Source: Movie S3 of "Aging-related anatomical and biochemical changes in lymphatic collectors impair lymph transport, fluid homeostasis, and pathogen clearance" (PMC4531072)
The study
The authors compare lymphatic collectors (the vessels that carry lymph to the lymph nodes) in adult and aged rats and mice, looking at their structure, proteins, contraction, permeability and handling of injected microbes.

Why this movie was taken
It is part of the intravital multiphoton imaging of collectors in the leg of anaesthetised mice. The animal is a 4-month-old C57BL/6J mouse. The caption lists GFP-expressing S. aureus and the fluorescent lymph tracer PEG-D680, injected into the footpad. No colour key is printed: red is probably the tracer and blue probably the second harmonic signal of collagen; GFP would be expected in green. Single panel, 81 frames. For PEG-D680 imaging the methods give a depth of 70 µm in 5 µm steps, every 1.2 min for up to 4 h, but other time-lapses used one plane at the highest frame rate, so the interval here is unsure. No clock or scale bar is visible.

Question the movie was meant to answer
What can be seen of the tracer, and of any bacteria, in and around the collector over time?

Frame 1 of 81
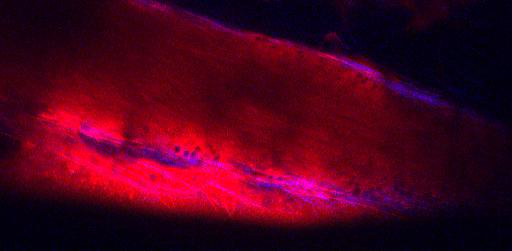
A lymphatic collector is a pumping tube: an endothelial lining, muscle cells that contract in waves, and one-way valves together push lymph toward the draining node. Collagen in and around the wall bears load, while endothelial junctions and the glycocalyx help limit leakage. Lymph also carries immune cells and, during infection, microbes. Here the footpad received PEG-D680, which the initial lymphatics take up, and GFP-expressing S. aureus. The experiment asks whether this 4-month-old adult mouse keeps both inside the vessel, the baseline against which aged collectors can be judged.

The tracer has already reached the leg. It weakly fills a broad, tapering space bordered by two collagen-rich edges, probably the collector lumen and its walls. Tracer is much stronger along and just beyond one edge, among collagen fibres; this could be lymph pooled in an obliquely cut part of the vessel, tracer bound to the wall, or tracer that has escaped, and one frame cannot separate these. Several small round bodies exclude the tracer beside that edge, probably unlabelled cells such as leukocytes. An elongated tracer-poor band also runs along it, perhaps wall tissue or a valve leaflet. No distinct GFP bacteria are visible, and pumping cannot be judged yet.

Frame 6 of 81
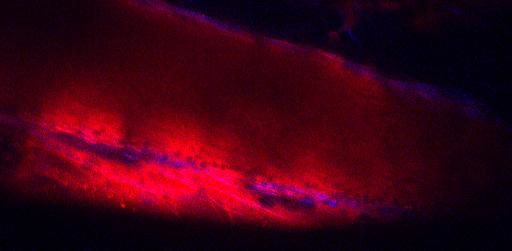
The collector seems to be carrying or holding cells along its tracer-rich edge. Small round bodies that exclude PEG-D680 rearrange only partly between frames, while the nearby collagen fibres hold still through frame 5, so at least some are probably mobile cells rather than fixed holes in the wall. The few that can be followed through frame 5 shift by no more than about half a body width, toward the narrowing end, far too little for cells carried freely in moving lymph. By now several line up in a loose row on the lumen side of that edge. Leukocytes adhering to or crawling on the endothelium, or held in nearly still lymph, would fit, but red cells are possible.

The tracer distribution is otherwise stable, with no spreading front beyond either edge, so there is no sign yet of progressive leakage. The tracer-poor band stays put through frame 5, which favours wall tissue over a moving valve leaflet. In frame 6 both edges change together and different fibres appear, more likely a tissue or focus shift than a contraction. No GFP bacteria are evident.

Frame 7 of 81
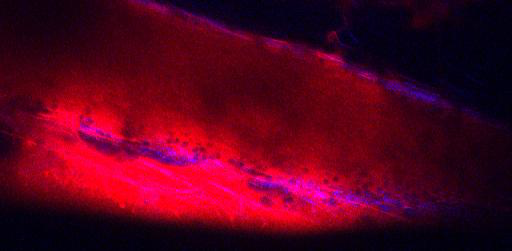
The tissue beside the collector abruptly shows more PEG-D680: outside the tracer-rich wall its signal is about half again as strong as in frames 5 and 6, and the bright zone reaches roughly two body widths farther from the wall. The lumen brightens too, by about a fifth over frame 5. Collagen, whose second harmonic signal does not depend on tracer, mostly just recovers from the dim frame 6, so a return of focus does not explain all of the gain. Tracer spreading outward, or a section that now cuts deeper into already labelled tissue, could; a step within one frame favours the second, but a leak cannot be excluded. Both collagen-rich edges stay almost where they were, so this is not a contraction.

This section contains many more round, tracer-excluding bodies, strung along the lumen side of the collagen and clustered toward the narrowing end. A few lie on its far side, so some may sit within or outside the wall, as resident or migrating leukocytes would. Because so many appear at once, the count reflects the section as well as the cells. The tracer-poor band now ends bluntly, leaving wall tissue or an obliquely cut valve leaflet possible. No GFP bacteria are distinguishable.

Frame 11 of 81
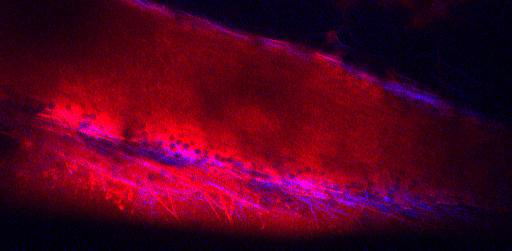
The collector neither contracts nor leaks further: both collagen-rich edges hold their position, and PEG-D680 does not advance past its earlier outer limit. Instead, the dense tracer haze beyond the tracer-rich edge thins, mostly between frames 7 and 9, and exposes fine fibres splaying outward. Lumen tracer stays level or rises slightly, so this is not general bleaching or tracer loss. Another small change of depth, into fibrous connective tissue around the wall, probably explains it best, though local clearance of pooled tracer is possible.

Some fibres carry strong tracer signal alongside or without obvious collagen signal. PEG-D680 may therefore lie on or between matrix fibres outside the lumen, though when it got there is unknown.

The clustered tracer-excluding bodies on the lumen side keep a similar arrangement from frame 8 to 11, and those that can be followed creep toward the narrowing end by roughly a quarter of a body width per frame, past a stationary wall. That favours cells adhering to or crawling on the endothelium, perhaps leukocytes, over cells carried freely in lymph. GFP bacteria remain undetected.

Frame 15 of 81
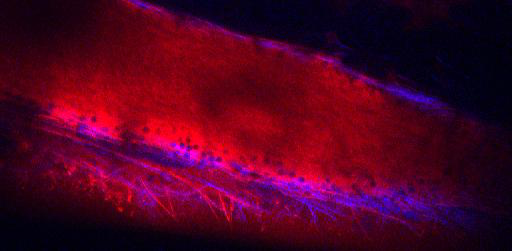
The tracer outside the collector continues to thin while the lumen stays filled and becomes slightly brighter, so there is no sign of new leakage. The same splayed fibres and rounded tracer-rich clumps remain recognisable as the haze fades around them. That makes local clearance of loose PEG-D680 more plausible than before, leaving a fraction held on matrix or perhaps taken up by macrophages. Slow focus drift still competes, because more collagen fibres emerge toward the narrowing end.

Many tracer-excluding bodies on the lumen side keep creeping along the wall toward the narrowing end, by a quarter to a third of a body width per frame, while the wall beside them and one similar body outside it stay put. Others regroup too much to follow. The shared, slow direction fits cells, perhaps leukocytes, crawling on the endothelium or dragged along it by sluggish lymph, whereas the outside one may be resident. Similar bodies also appear inside the opposite wall by frame 13. The narrowing end may therefore be the downstream one, though nothing here shows the node. Vessel width nearly holds, and no GFP bacteria are evident.

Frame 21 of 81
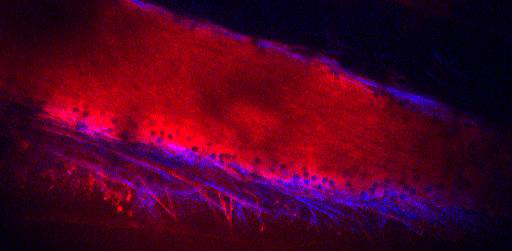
The tissue just outside the collector keeps losing loose PEG-D680, but in frame 18 a diffuse haze appears all at once beyond the splayed fibres, where it had been almost dark. It is strongest far from the vessel, while the tissue next to the wall dims in the same frame, and it then falls by about a third by frame 21. A leak through this stretch of wall should be brightest beside it, so tracer-bearing fluid reaching the tissue from elsewhere, or a shift of overlying material, is likelier.

Several rounded bodies among the fibres become brighter and better defined, especially from frame 18. They hold position, and the brightest gains signal while the haze near it fades, so lower background alone does not explain it. Resident macrophages concentrating tracer by endocytosis would fit, but that stays a guess, and focus drift could also sharpen them.

Inside the wall, many tracer-excluding bodies still creep toward the narrowing end at about a quarter of a body width per frame, as cells crawling on endothelium or moved by sluggish lymph would. A dark notch among them stays fixed, so it is probably attached tissue or shadowing. The lumen stays filled, and no GFP bacteria are evident.

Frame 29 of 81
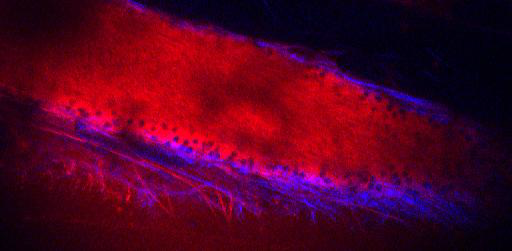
The collector is moving cells slowly along both sides of its lining. Beside the tracer-rich edge, individual tracer-excluding bodies can be followed over many frames, advancing toward the narrowing end by about a quarter of a body width per frame; others rearrange too much to trace. Another group gathers inside the opposite wall toward the narrowing end, clear in frames 24 to 26, sparser in 28 and prominent again in 29, and those that can be followed creep the same way more slowly. The middle of the lumen shows few distinct bodies. Leukocytes on the endothelium or in slow near-wall lymph would fit, but their identity is unresolved. The fixed dark notch persists through frame 28 and loses definition in 29.

Outside the vessel, the rounded tracer-rich bodies dim from frame 24, partly return in 28 and fade again in 29, as a long tracer-bearing fibre sharpens. Small changes of depth explain this better than rapid loss, so the earlier case for macrophage uptake is weaker. The lumen stays filled, while the opposite wall has crept slightly inward since the start. The faint haze beyond the fibres rises slightly, without a front that would establish leakage. No GFP bacteria are evident.

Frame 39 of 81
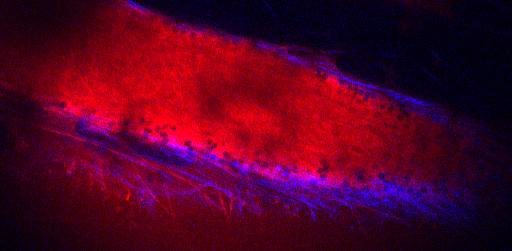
The collector goes on moving cells along its lining. Most tracer-excluding bodies that can be followed, on both sides, creep toward the narrowing end by a fraction of a body width per frame, while at least one beside the tracer-rich wall hardly moves. With the fibres beside them stationary, the cells rather than the plane are moving, and their unequal speeds suggest adhesion or crawling as well as any push from near-wall lymph. Between them, other bodies change place too much to trace and may be travelling faster.

The notch that faded in frame 29 is back in the same place. It reaches obliquely into the lumen in frame 31, then blurs and varies in outline. A flexible flap, such as part of a valve leaflet, or cells collecting at a fixed attachment could do this. A broader dim patch in mid-lumen also stays put, so it is probably shadowing or out-of-plane tissue rather than a parcel of lymph.

Outside, the brightest rounded body persists as the long tracer-bearing fibre fades, keeping local tracer retention possible. No contraction, advancing leak or GFP bacteria are evident.

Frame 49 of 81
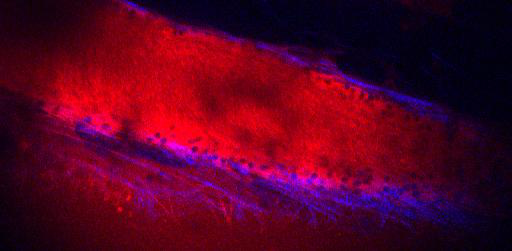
The collector keeps cells moving along a filled tube. Bodies that can be followed beside both walls still travel toward the narrowing end, one by about half a body width per frame between frames 39 and 45, another much more slowly, so they do not simply share one flow speed. Many neighbours take up new positions too quickly to trace. The notch stays attached at the same place, with bodies appearing on either side of it, so it does not visibly block them. A few bodies look elongated in frame 49, perhaps smeared by moving during the scan.

The idea that cells keep to the margins needs a caution. In a tube, lymph generally flows fastest in the middle and slowest at the wall, so mid-lumen cells may simply be too blurred to resolve. Faint oblique streaks in the central tracer would fit, but could be noise.

Outside, the tracer-bearing fibres fade in frame 49 while the small rounded tracer-rich bodies remain. A slight depth change could explain this, and the small rise in haze shows no advancing front. Neither contraction nor GFP bacteria are evident.

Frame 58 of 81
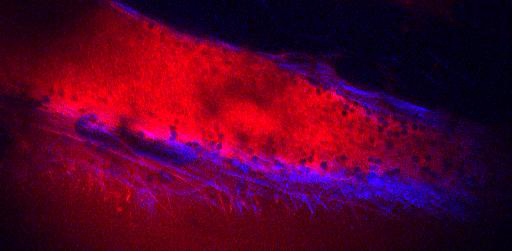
The collector keeps cells creeping toward its narrowing end through a filled lumen until frame 57. In frame 58 the visible tube then narrows by about a tenth in one frame: the opposite edge sits at least a body width further inward along most of its length, and the tracer-rich edge shifts inward too. Many sharp bodies now spread across the narrowing end rather than lining its margins.

A small contraction could narrow the tube, and muscle in the wall makes that possible. A section nearer the vessel's roof or floor would also be narrower, would catch near-wall cells across its width, and would show more collagen face-on. Since the collagen fans out and the external rounded tracer-rich bodies dim at the same time, a depth shift, possibly from tissue movement, seems likelier; a stroke should relax again, so a quick return of both edges would favour contraction.

These cells strengthen the caution that apparent margin-keeping partly reflects where cells can be resolved. The notch and mid-lumen dim patch persist. Neither an advancing leak nor GFP bacteria are evident.

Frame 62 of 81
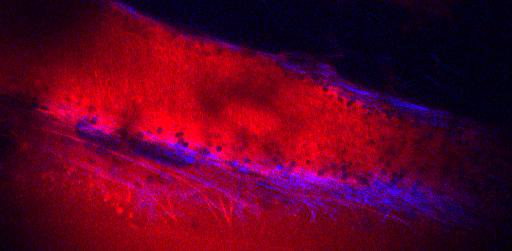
The collector only partly returns toward its earlier view. The sharp tracer-excluding bodies spread across the narrowing end in frames 58 and 59 thin out and blur by 61 and 62, the face-on collagen recedes, the external tracer-rich bodies brighten and the tracer-rich edge moves most of the way back. The opposite edge does not: it stays where it jumped in frame 58. That is no pumping stroke, which should relax on both sides; a lasting shift of tissue or depth, or a sustained rise in wall tone, would fit.

Cells still lie beside the wall: in frame 61 several form a loose chain along the lining, and by 62 that chain has broken up. Fewer can be followed than before, so a common direction is no longer clear. The notch again extends obliquely into the lumen in 62, keeping a flexible valve flap possible.

PEG-D680 haze outside rises steadily from 58 to 62 while the lumen dims slightly. The rise is about twice as large far from the vessel as next to the wall, and begins far out, so tracer spreading in from elsewhere explains it better than a leak through this wall, which should be strongest beside it. No GFP bacteria are evident.

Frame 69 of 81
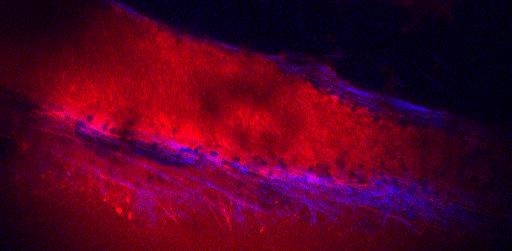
The collector keeps cells beside the lining of a filled tube, and some now gather at the fixed notch. Round tracer-excluding bodies sit around its base and tip in frames 67 and 68, then partly disperse by 69. Much of the notch's changing outline may therefore come from cells collecting at an attached structure, rather than from a flap swinging. A valve leaflet could still be that attachment.

Many sharp bodies spread across the narrowing end in frames 64 and 65, then thin out by 69. Meanwhile the opposite edge shifts inward by up to about a body width from frame 64 and mostly moves back at 69. This small, slow excursion could be a change of tone, but the collagen there also fans out in 65 and the bodies sharpen with it, so a depth shift is likelier than a pumping stroke. A passing group of leukocytes is possible as well.

The PEG-D680 haze outside stops rising and is lower by 69, again changing most far from the vessel, when the lumen is dimmer too. A progressive leak should keep adding tracer outside. The brightest external rounded bodies stay in place, consistent with retained tracer. No GFP bacteria are evident.

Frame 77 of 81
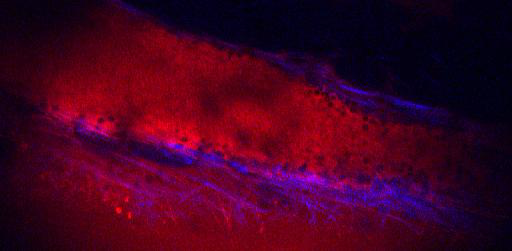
The collector keeps cells beside a steady wall, with no pumping stroke: both collagen-rich edges nearly hold their positions. The slow movement is no longer uniform. One tracer-excluding body beside the tracer-rich wall slips back toward the wide end by about one and a half body widths between frames 69 and 72, then holds to 74, as a crawling cell or a brief reversal of near-wall lymph could produce. The bodies form a short chain along the lining in frame 73 that has broken up by 74, and others line the opposite wall clearly in 76 and 77. One similar body outside the vessel stays put, supporting a split between mobile cells inside and a resident cell in the tissue.

A pair on the wide-end side of the notch looks slightly nearer to it from frame 74 to 77. If these are the same cells, they move slowly enough for crawling or sluggish near-wall lymph, but their identity is uncertain. The notch remains attached while its outline blurs and changes, so a leaflet is still unproven.

PEG-D680 dims by roughly a sixth to a quarter along the lumen, and the outside haze falls less. Dilution, bleaching or depth drift could explain this; progressive leakage would not be expected to lower both. The brightest external bodies persist, and GFP bacteria remain undetected.

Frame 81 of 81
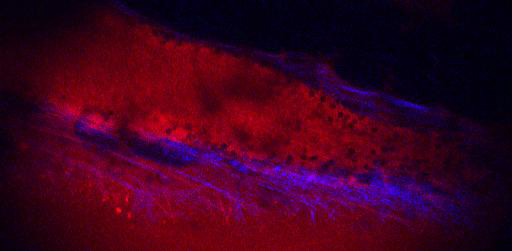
The collector ends the movie still holding lymph and cells along its lining, with no pumping stroke: the edges move only slightly. The pair of tracer-excluding bodies beside the notch is no longer recognisable in frame 78, so the slow approach suggested at frame 77 is doubtful. On the other side of the notch, one body lies slightly farther toward the narrowing end in each frame from 78 to 81. If it is one cell, it is crawling or drifting slowly, in the direction most followed cells took earlier, but look-alike neighbours leave this uncertain. Many sharp bodies again spread across the narrowing end by 81, as cell arrival or another small depth change would produce.

PEG-D680 holds nearly level in the centre and wide part of the lumen and dims slightly toward the narrowing end. The outside haze rises by about a tenth at 79, again without a front from the wall, and falls back by 81, so no leak is shown. Overall, this adult collector shows slowly moving cells, possibly leukocytes, with most followed ones heading for the narrowing end, a visible section that has narrowed by about a fifth, and retained tracer, but no advancing leak. Bacteria were never distinguishable, so their containment remains untested here.

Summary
A lymphatic collector carries lymph, with its solutes and cells, through an endothelial tube whose muscle and valves drive flow and whose collagen bears load. Here PEG-D680 is already in the vessel at frame 1, weakly in the lumen and strongly in or beside one wall. The outer signal steps up at frame 7, then thins to frame 21 while the lumen brightens; the lumen stays strongly filled until about frame 66 and dims toward 81. A separate haze appears abruptly far outside at 18, rises again from 58 to about 63, then falls.

Tracer-excluding bodies, possibly leukocytes, line both walls. From about frame 7 to 57 nearly all that can be followed creep toward the narrowing end, typically a quarter of a body width per frame, while others regroup too much to trace; later the direction is mixed. They look widespread at the narrowing end in 58–59, 64–65 and 81, partly through depth shifts.

No pumping stroke is recognisable. The edge opposite the tracer-rich wall moves slowly inward, then steps in at 58 and stays, so the section ends about a fifth narrower, by drift or tone. Times are frames only; at 1.2 min per frame the movie would last about 96 min, but the interval is uncertain.

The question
Partly answered. PEG-D680 fills the lumen and also lies among collagen fibres outside one wall from frame 1. The later haze, at 18 and again at 58–62, grows more far from the vessel than beside it, so it probably comes from elsewhere, not through this wall. Progressive leakage is not shown; slow leakage, the step at frame 7, or escape before frame 1 cannot be excluded, because depth shifts affect these intensities.

For bacteria there is no answer: no distinct GFP signal appears in any frame, in the lumen, wall or tissue. In a companion movie of a 4-month-old mouse, bright spots, presumably bacteria, stand out clearly, one of them beside the wall. Here they may be absent from this plane, too dim, or not displayed. A review of the group's work reports about 100 times more bacteria around aged than young collectors (PMC5454878); this movie cannot test that. The dark bodies are unlabelled and should not be read as bacteria.

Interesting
1. Many cells creep the same way along both linings, at unequal speeds. In other work leukocytes crawl in lymphatic capillaries but are carried passively once in contracting collectors (PMC8161367), so creeping here suggests adhesion or nearly stalled lymph. I am confident of the movement and direction, not of the type: each body spans about 1/25 of the lumen, so 7 µm leukocytes would imply a vessel near 180 µm wide, against roughly 50–60 µm in two companion movies. A scale, leukocyte reporters and an adhesion-blocking antibody would test this.

2. Rounded tracer-rich bodies outside the wall sharpen from frame 18 and some remain at 81. Macrophages may take up PEG-D680 that reaches the tissue. Confidence is low to moderate, since their brightness varies with depth. A macrophage reporter, depth stacks and macrophage depletion would test it.

3. A notch stays attached to the wall while its outline changes and cells gather there (frames 67–68). It could be a valve leaflet that slows cells, but confidence is low. Prox1 reporter imaging in three dimensions would identify a valve, and the same stacks would show whether the narrowing is a real change of tone.

